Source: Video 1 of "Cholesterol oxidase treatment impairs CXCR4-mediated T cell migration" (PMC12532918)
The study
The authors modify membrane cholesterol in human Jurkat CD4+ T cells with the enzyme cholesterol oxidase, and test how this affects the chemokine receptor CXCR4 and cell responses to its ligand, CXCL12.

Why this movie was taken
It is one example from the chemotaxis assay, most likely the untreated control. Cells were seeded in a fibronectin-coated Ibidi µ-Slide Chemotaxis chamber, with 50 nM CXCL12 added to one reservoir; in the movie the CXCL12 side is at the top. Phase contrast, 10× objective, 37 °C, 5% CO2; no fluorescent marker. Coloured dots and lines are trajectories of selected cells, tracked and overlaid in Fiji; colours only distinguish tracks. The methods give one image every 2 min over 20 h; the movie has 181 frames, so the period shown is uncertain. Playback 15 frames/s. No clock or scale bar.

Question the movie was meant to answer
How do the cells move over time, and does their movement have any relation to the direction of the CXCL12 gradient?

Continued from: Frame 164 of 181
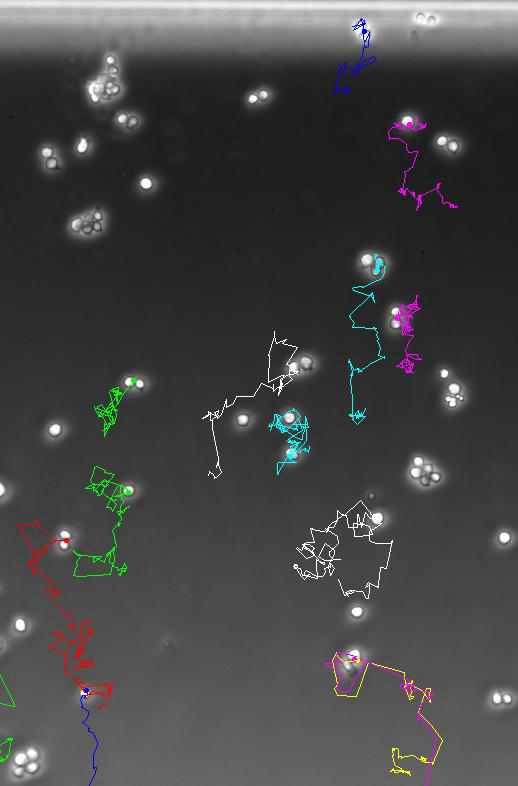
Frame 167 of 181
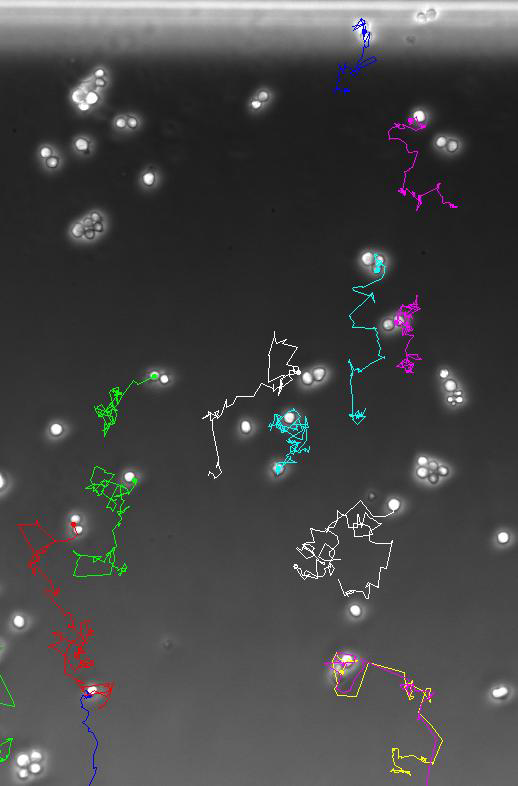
The T cells regain a little ground toward CXCL12, but most moves stay oblique or crosswise. The red-tracked pair recovers about one to two cell diameters while still moving sideways, and the longest-tracked cell makes a comparable, more gradual oblique advance. The paired daughters that had just jumped obliquely pivot and continue almost purely sideways, so their last burst did not fix a heading. Weak CXCR4 bias on short-lived actin fronts fits this, but a random walk would look much the same over so short a time.

Two moves oppose the gradient. The tracked cell that left the clump of three steps away from CXCL12 and from its former partner, quickly, then settles and looks dimmer, possibly because it flattens onto fibronectin. The mid-channel pair that had given back part of its climb slips further. Nearer the source, the teardrop-shaped cell withdraws its point and rounds up without advancing, which supports a failed protrusion, though a retracting tail remains possible. The CXCL12-side aggregate balls up, then stretches again without gaining ground.

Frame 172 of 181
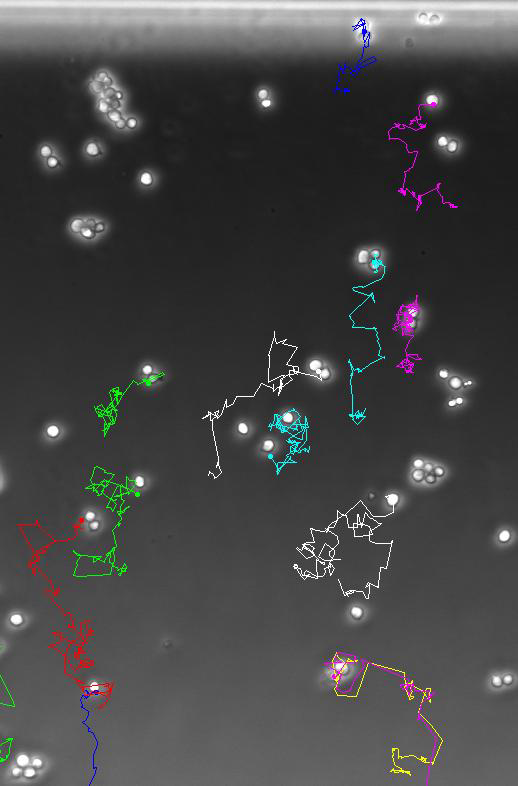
The T cells make only a few short gains toward CXCL12, while adhesion drives the largest rearrangement. The CXCL12-side aggregate, which had been separate from the nearby pair, stretches obliquely away from the source until it touches that almost stationary pair, forming one long chain. Its moving cells probably generate the extension and cell-cell adhesion holds the contact, so clumping again competes with steering.

The single tracked cell nearer the source climbs a little over one cell diameter, then steps sideways. The tracked cell that left the clump of three reverses once more, moving about two diameters toward CXCL12 and its former partners while regaining brightness, which fits rounding up after flattening. CXCR4-biased fronts could explain both moves, but the second cell's repeated reversals suit unstable polarity equally well. The red-tracked pair moves sideways, the longest-tracked cell nearly holds position, and the far-side group slips slightly away, still with a dim lobe.

In the mid-channel clump of larger and smaller bodies, a larger cell with tiny bodies at its side separates from others; the small ones are probably fragments of a dead cell, and those contacts remain weak.

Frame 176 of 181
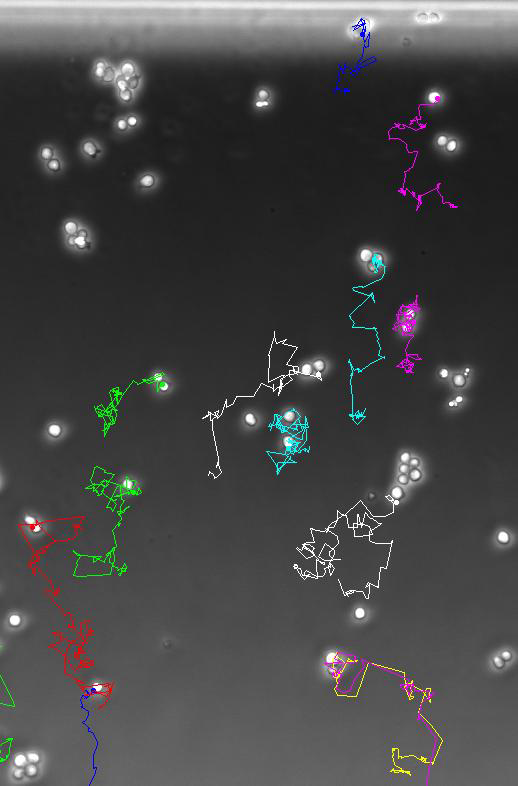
The T cells gain almost nothing toward CXCL12 here; their strongest movement runs across the presumed gradient. The red-tracked pair travels steadily sideways by about five cell diameters, nearly reversing its previous crosswise path, so its front can persist through several frames without being oriented by CXCL12. The tracked cell that left the clump of three also moves mainly sideways, until it lies below its former partner but not yet touching it. The far-side group withdraws its dim lobe and rounds up with only a slight advance, consistent with loss of spreading.

Contacts are made and broken alongside this. The CXCL12-side aggregate contracts back toward the source, pulling free of the almost stationary pair, so that link was too weak to resist its tension. In mid-channel, a compact clump elongates until it touches the longest-tracked cell, which barely moves; contact came from the clump, not from that cell's migration.

Near the source, one of the two sister cells born by frame 128, already shrunken and very bright, pinches into unequal small bodies while its sister stays round. So soon after its birth this is more likely apoptotic fragmentation than a second division, although blebbing without death is possible.

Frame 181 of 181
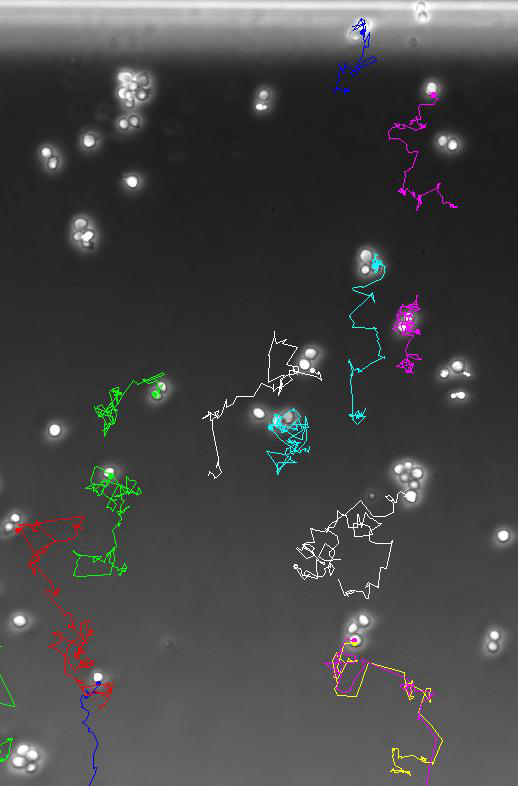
The T cells end as they have behaved throughout, with short bursts of which only some point toward CXCL12. The far-side group first holds still, then quickly jumps about two diameters obliquely that way, meets a nearly stationary untracked cell and stays attached. A new CXCR4-biased front could explain this, but so could adhesion pulling it in. The tracked cell that had left the clump of three climbs about two diameters and rejoins its partners, again both toward CXCL12 and toward contact. The red-tracked pair continues sideways, and the cell with the earlier directed run steps sideways with a slight gain. The longest-tracked cell moves about one diameter sideways as the clump touching it compacts, so it was probably towed. The CXCL12-side aggregate rounds up and shifts sideways.

Judged over the whole movie, all eleven cells or pairs tracked from near the start finish closer to CXCL12, by about seven cell diameters at the median, while their sideways shifts go both ways. Bias is therefore clearer in net displacement than in any single interval: polarity seems unstable but weakly steered. However, the tracked cells were selected, most untracked cells barely move, pairs are not independent, and without a no-gradient comparison chemotaxis remains unproven.

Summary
Jurkat T cells sense CXCL12 through CXCR4, which in T cells generally biases actin-driven fronts, while adhesion supplies traction and myosin II retracts the rear. Times are given as frames: 181 frames span about 6 h at 2 min each, or 20 h if images were skipped. Most cells begin round, and early tracks are compact tangles (frames 1–24). Movement then comes in bursts separated by pauses, with CXCL12-directed runs clearest in frames 24–38 (the longest-tracked cell), 47–64, 76–96, 120–143 and 156–160. Sideways or backward moves dominate frames 96–104, 150–156, 160–164 and 172–176. Stationary neighbours argue against bulk flow. Contacts form and break throughout, and the CXCL12-side aggregate moves back from the edge between 133 and 181, although one cell leaves it toward the source (133–137). At least seven cells appear to divide (by 12, 20, 108, 112, 120, 128 and 160), most with a visible band like a metaphase plate or a pinching bridge. One young daughter and a cell in a mid-channel clump later seem to fragment. Overall, polarity looks unstable and at most weakly steered, and part of what the tracks record is division and contact.

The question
The movie answers this partly. How the cells move is clear: they make intermittent bursts, turn often and interact strongly with neighbours. A relation to CXCL12 is suggested. All eleven cells or pairs tracked from near the start finish closer to CXCL12, by about seven cell diameters at the median, with the largest gains in the red-tracked pair and the pair with the long mid-channel climb; sideways shifts go both ways. In the companion movie, listed as oxidase-treated, only five of fourteen tracks finish closer and the median shift is about zero, so a gain is not built into the set-up. In an earlier study with the same kind of chamber, CXCL12 raised the forward migration index of untreated Jurkat cells [PMC9315926]. Opposing evidence is the ring-shaped path by 133, crosswise runs (150–156, 172–176), untracked cells that mostly barely move, and the retreating aggregate. Tracks were selected, pairs are not independent, and the gradient is invisible. Chemotaxis needs all-cell tracking and a no-gradient control, and one field per condition cannot establish a cholesterol effect.

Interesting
First, contact may mobilise cells. The nearly stationary far-side cell is met by another, then both travel about four cell diameters (120–126). This could be towing by adhesion or contact-triggered motility; contact can also end a run, as when the longest-tracked cell reaches its neighbour (38). The joint move is clear, but the cause is uncertain. Compare speed before and after many contacts, with adhesion blocked (for example, LFA-1).

Second, the far-side group's dim lobe changes sides (153–164). It might be a front that collapses and re-forms, but it repeatedly rounds into a small body, so it is more likely the smaller partner cell or its fragments moving around the larger one. Confidence in either reading is moderate. Image an F-actin reporter at higher magnification, with each cell labelled separately.

Third, the cell cycle may gate migration. The tracked cell that divides by 112 is nearly still from 96 to 143, and its daughters, still joined, jump only at 160–167. Yet some single cells hardly move from frame 1 to 181 without dividing, so surface CXCR4 or adhesion may also differ. The difference is clear, but its cause is unknown. Label CXCR4 and a cell-cycle reporter, then relate each to individual tracks.

